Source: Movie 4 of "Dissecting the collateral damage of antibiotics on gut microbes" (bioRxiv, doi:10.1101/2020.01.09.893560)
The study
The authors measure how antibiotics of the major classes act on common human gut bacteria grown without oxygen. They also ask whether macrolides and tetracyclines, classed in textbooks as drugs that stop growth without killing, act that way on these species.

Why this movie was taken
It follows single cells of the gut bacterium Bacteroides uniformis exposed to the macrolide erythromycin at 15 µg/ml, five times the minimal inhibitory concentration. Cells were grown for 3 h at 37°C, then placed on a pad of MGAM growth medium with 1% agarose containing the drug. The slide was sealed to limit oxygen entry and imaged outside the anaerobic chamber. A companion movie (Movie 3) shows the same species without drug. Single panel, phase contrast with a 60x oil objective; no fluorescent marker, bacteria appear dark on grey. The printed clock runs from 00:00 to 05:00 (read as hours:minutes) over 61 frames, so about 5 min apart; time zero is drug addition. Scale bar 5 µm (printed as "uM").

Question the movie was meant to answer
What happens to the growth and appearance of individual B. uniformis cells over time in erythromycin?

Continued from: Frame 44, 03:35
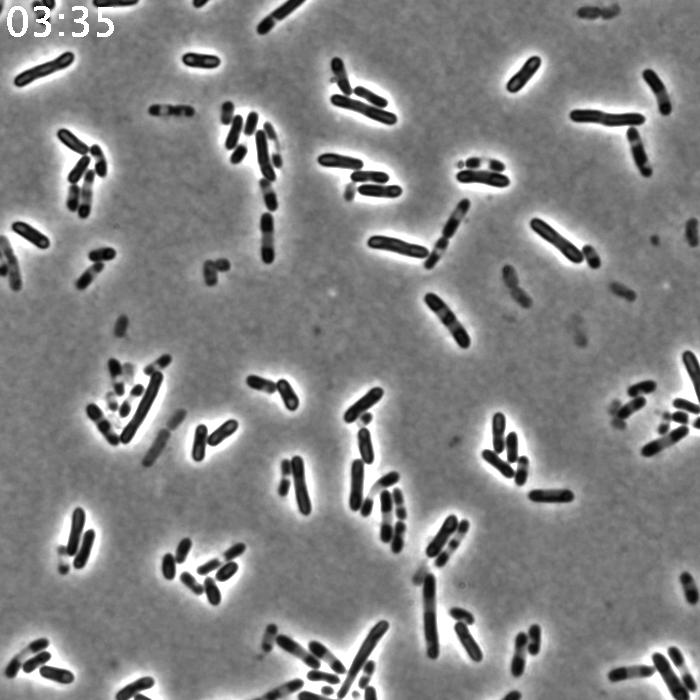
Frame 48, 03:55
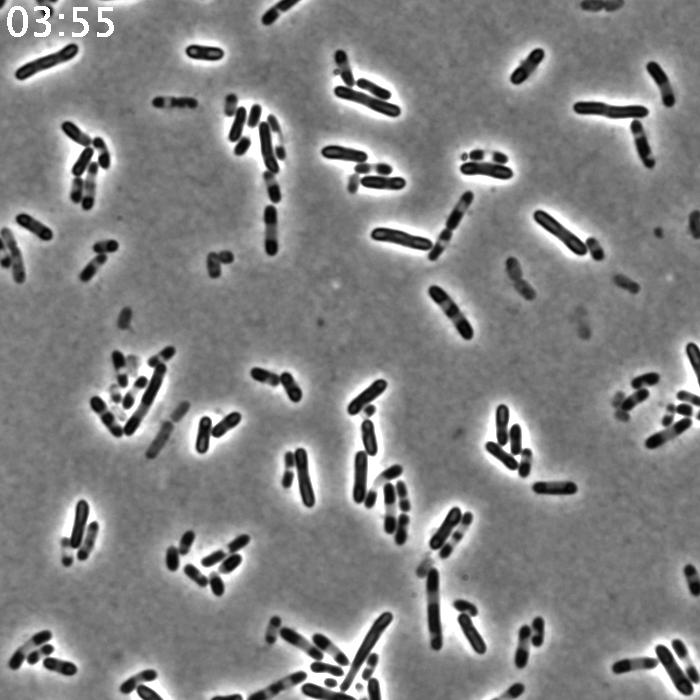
Cytoplasmic collapse keeps claiming single cells while growth stays arrested. In the stacked group near the upper centre, the short middle rod is evenly dense at 03:35, starts to pale at 03:40, and by 03:45 has a clear gap between two dark poles, which it then holds to 03:55. The rod just below it, almost touching, stays dense. In the lower-left trio, one of the two dark parallel rods becomes grey and banded by 03:50 beside an unaffected partner, and a small rod in the corner group below also turns patchy. The longest rod of the crowded cluster, which outlasted every neighbour there, now breaks into dense segments too.

Each new case keeps its rod shape, so the membrane barrier has probably failed while the wall still stands, with the remaining cytoplasm condensing into plugs.

The lone central rod keeps the pattern it acquired by 03:30 while shortening by another 2% or so, as expected of a wall no longer held stretched by turgor, and older ghosts persist. Several isolated rods remain dense. Neighbours sharing the same drug and oxygen exposure fail at different times, pointing to differences in cell state, but this does not separate the two causes.

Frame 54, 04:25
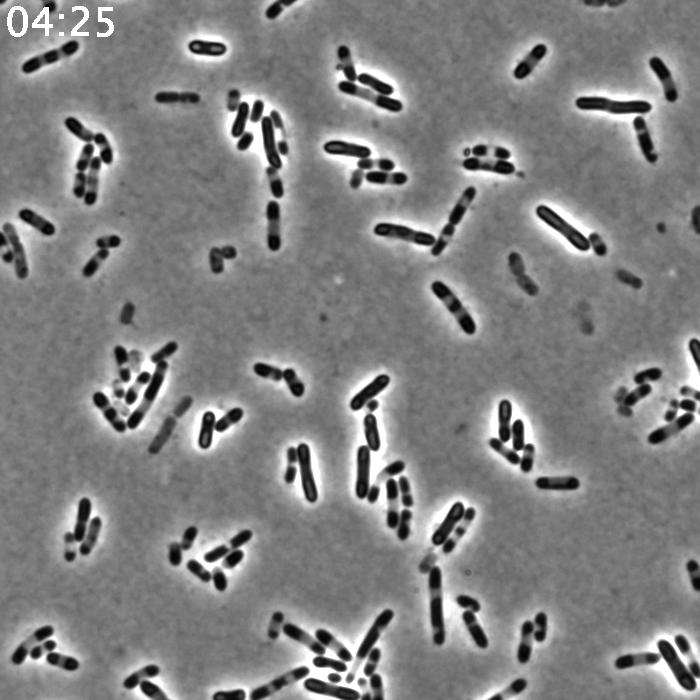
Cytoplasmic collapse is now overtaking many of the long rods that had held out, while growth stays arrested. The lower of the two parallel rods, dense about 100 minutes after its partner failed, bands by 04:20 as a small knob appears at one pole. The knob persists at 04:25, like the one on its partner. A second such case strengthens the link between polar blebbing and collapse: envelope or cytoplasm is probably pushed out where the wall is weak, as the membrane barrier fails.

Other failures are staggered. In the stacked groups near the upper centre, two rods gain lasting pale gaps, including the one that stayed dense beneath the short middle rod. The longest cell in the bottom group loses density along its lower half. The long rod touching the end-to-end pair turns patchy only at 04:25.

Outlines mostly persist, so the walls still stand. A few isolated rods remain dense. This looks increasingly like delayed death, though oxygen remains unexcluded.

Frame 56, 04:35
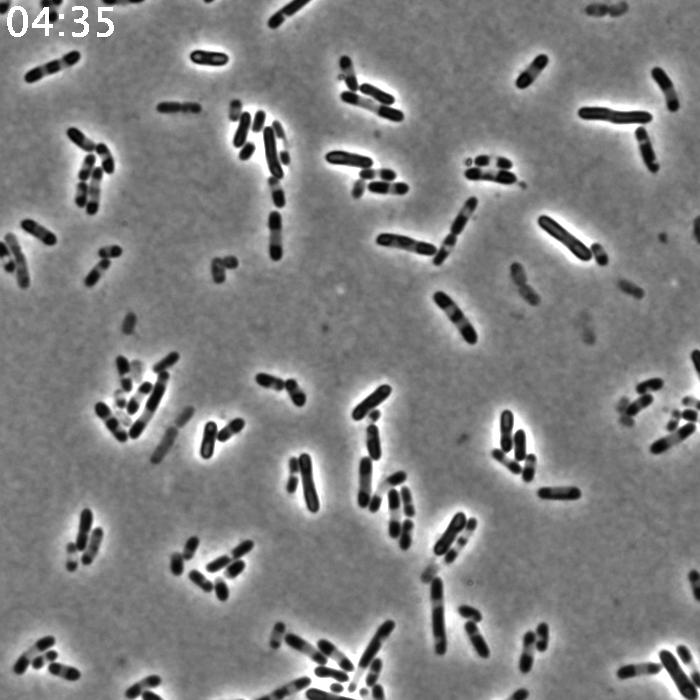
Growth stays arrested, and the newest failures are settling into the banded state. In the lower of the two parallel rods, the pale gap that opened by 04:20 stays much as it was at 04:25, between two very dense end segments, and the polar knob neither swells nor detaches further. The collapse has therefore stalled within about ten minutes: the membrane barrier has probably failed and the cytoplasm has condensed as far as it quickly can, while the wall still keeps the rod shape. The long rod touching the end-to-end pair also keeps its patchiness, so its change at 04:25 was a lasting failure.

In the central chain, two neighbouring rods that kept strong halos through 04:30 look paler in places at 04:35 and lose some halo. They are probably starting to collapse, though a single time point leaves this provisional.

The long isolated rod beside its failed short neighbour and the kinked rod nearby remain dense. Such holdouts show that tolerance still varies widely, but not that these cells are viable; oxygen also remains a possible contributor.

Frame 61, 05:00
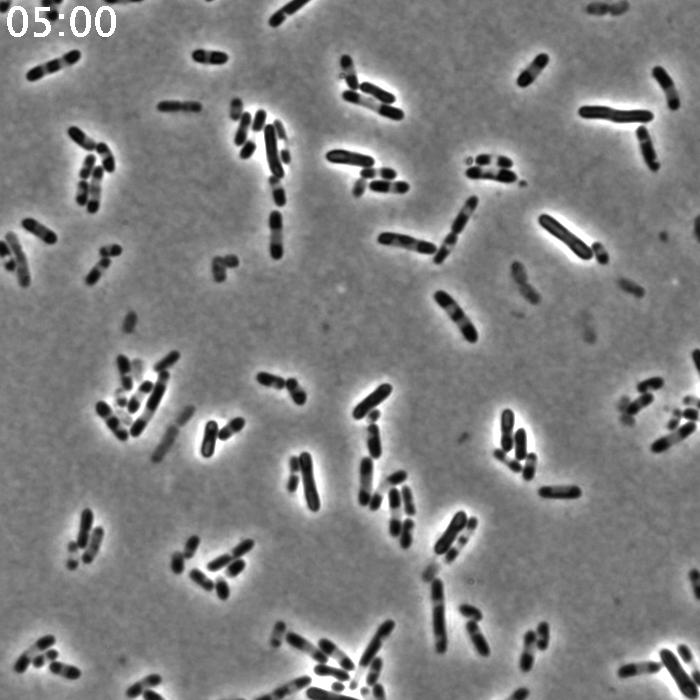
Growth remains arrested, and another isolated holdout collapses. The short rod alone near the upper left keeps a strong halo through 04:40, but by 04:45 it has a pale gap between dense ends and its halo has weakened, a state it holds to 05:00. It also ends up shorter by roughly 5–10%. A weaker halo would tend to make a dark rod look longer, not shorter, so this is probably real: its wall, no longer stretched by turgor, relaxed as the membrane barrier failed and solutes escaped.

Most banded cells and ghosts barely change, and the polar knobs stay small. The two central-chain rods flagged at 04:35 stay banded, supporting lasting failure.

After five hours, the sequence is slowing growth, arrest, then staggered collapse, mostly without visible wall rupture. About a dozen rods, including the long isolated rod and the kinked rod, remain dense, so tolerance varies. The pattern resembles killing more than simple stasis, but proving it requires regrowth tests. In the drug-free movie this species keeps dividing under the same kind of mount until it fills the field by about 02:30, so oxygen is unlikely to explain the early arrest; that movie ends too soon to judge the later collapse.

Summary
*B. uniformis* rods elongate and divide by continually making envelope and division proteins, and erythromycin is known to stall ribosomes. Here the cells slowed gradually. Isolated rods gained about a tenth in the first 15 minutes, roughly a third of the pace of drug-free cells, whose covered area doubles in about 40 minutes. They lengthened by about 20–55% before near-arrest around 01:20–01:35. Incomplete inhibition or existing proteins probably supported this early growth.

Damage then spread cell by cell. A few cells faded to grey ghosts from the start, some already damaged at 00:00. From about 01:10, others developed pale gaps between dense segments, with weakened halos; this became common by 03:35 and affected most rods by 05:00. The gaps appeared within 5–10 minutes and mostly persisted. Collapsed rods then contracted, by about 5–10% in many and over 20% in those that failed early, while dense rods did not shorten. The membrane barrier has probably failed, with turgor lost and cytoplasm condensing as the wall relaxes; phase contrast cannot confirm this. Neighbours failed hours apart, and about a dozen rods stayed dense to the end.

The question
Individual cells first slow and nearly stop growing, then most lose their uniform dense interior, as bands or as pale ghosts. The movie answers clearly for growth and appearance: 00:00 to 01:20 shows elongation and division, 01:20 to 02:35 near-arrest with early banding, and 02:55 to 05:00 widespread collapse.

It answers only partly whether erythromycin kills. Progressive damage after arrest, with no banded cell seen to resume growth, favours death over simple stasis, but neither permeability nor regrowth was measured. In Movie 3, drug-free cells divide until they fill the field by about 02:30 and show no banding spreading among them, so oxygen is unlikely to explain the early arrest. That movie ends at 02:35, before most collapses here, and its crowded cells may remove oxygen themselves. *B. vulgatus* in erythromycin (Movie 2) shows the same banding, so it is not peculiar to one species. Viability counts and a longer, sparse drug-free control are still needed.

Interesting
1. Cells show two forms of collapse: even fading to ghosts, and abrupt banding that stalls. These could reflect leakage of contents versus condensation after water loss. Nucleoid compaction alone is a poor explanation for banding: in *E. coli* it follows translation block within minutes (PMC4488752), whereas banding comes after an hour or more, with halo loss and shortening. I am confident the appearances differ, less so about mechanism. Membrane, DNA and permeability dyes, with a cytoplasmic reporter, could test it.

2. Not every cell arrested. The long rod beside a failed short cell lengthened by about 15% after 01:20, nearly 80% in all, while its core became paler; the kinked rod stayed dark without measurable growth after 01:20. The first may accumulate less drug or retain more translation, and may be diluting its contents as it elongates, which is a guess. Single-cell tracking with a nascent-protein label, then drug washout, would test tolerance and recovery.

3. Small blebs accompany some collapses: a knob at the pole of one parallel rod, a blob beside a bottom-group cell, and a dome-like arc seen for one frame as the open sister pair lost its halo. Movie 2 shows similar polar blobs on banded cells. The other parallel rod had its knob from the start. Local breaches at weak envelope sites are a likely explanation, and most collapses show no visible release. Faster imaging with membrane and wall labels, or electron cryotomography, could test it.

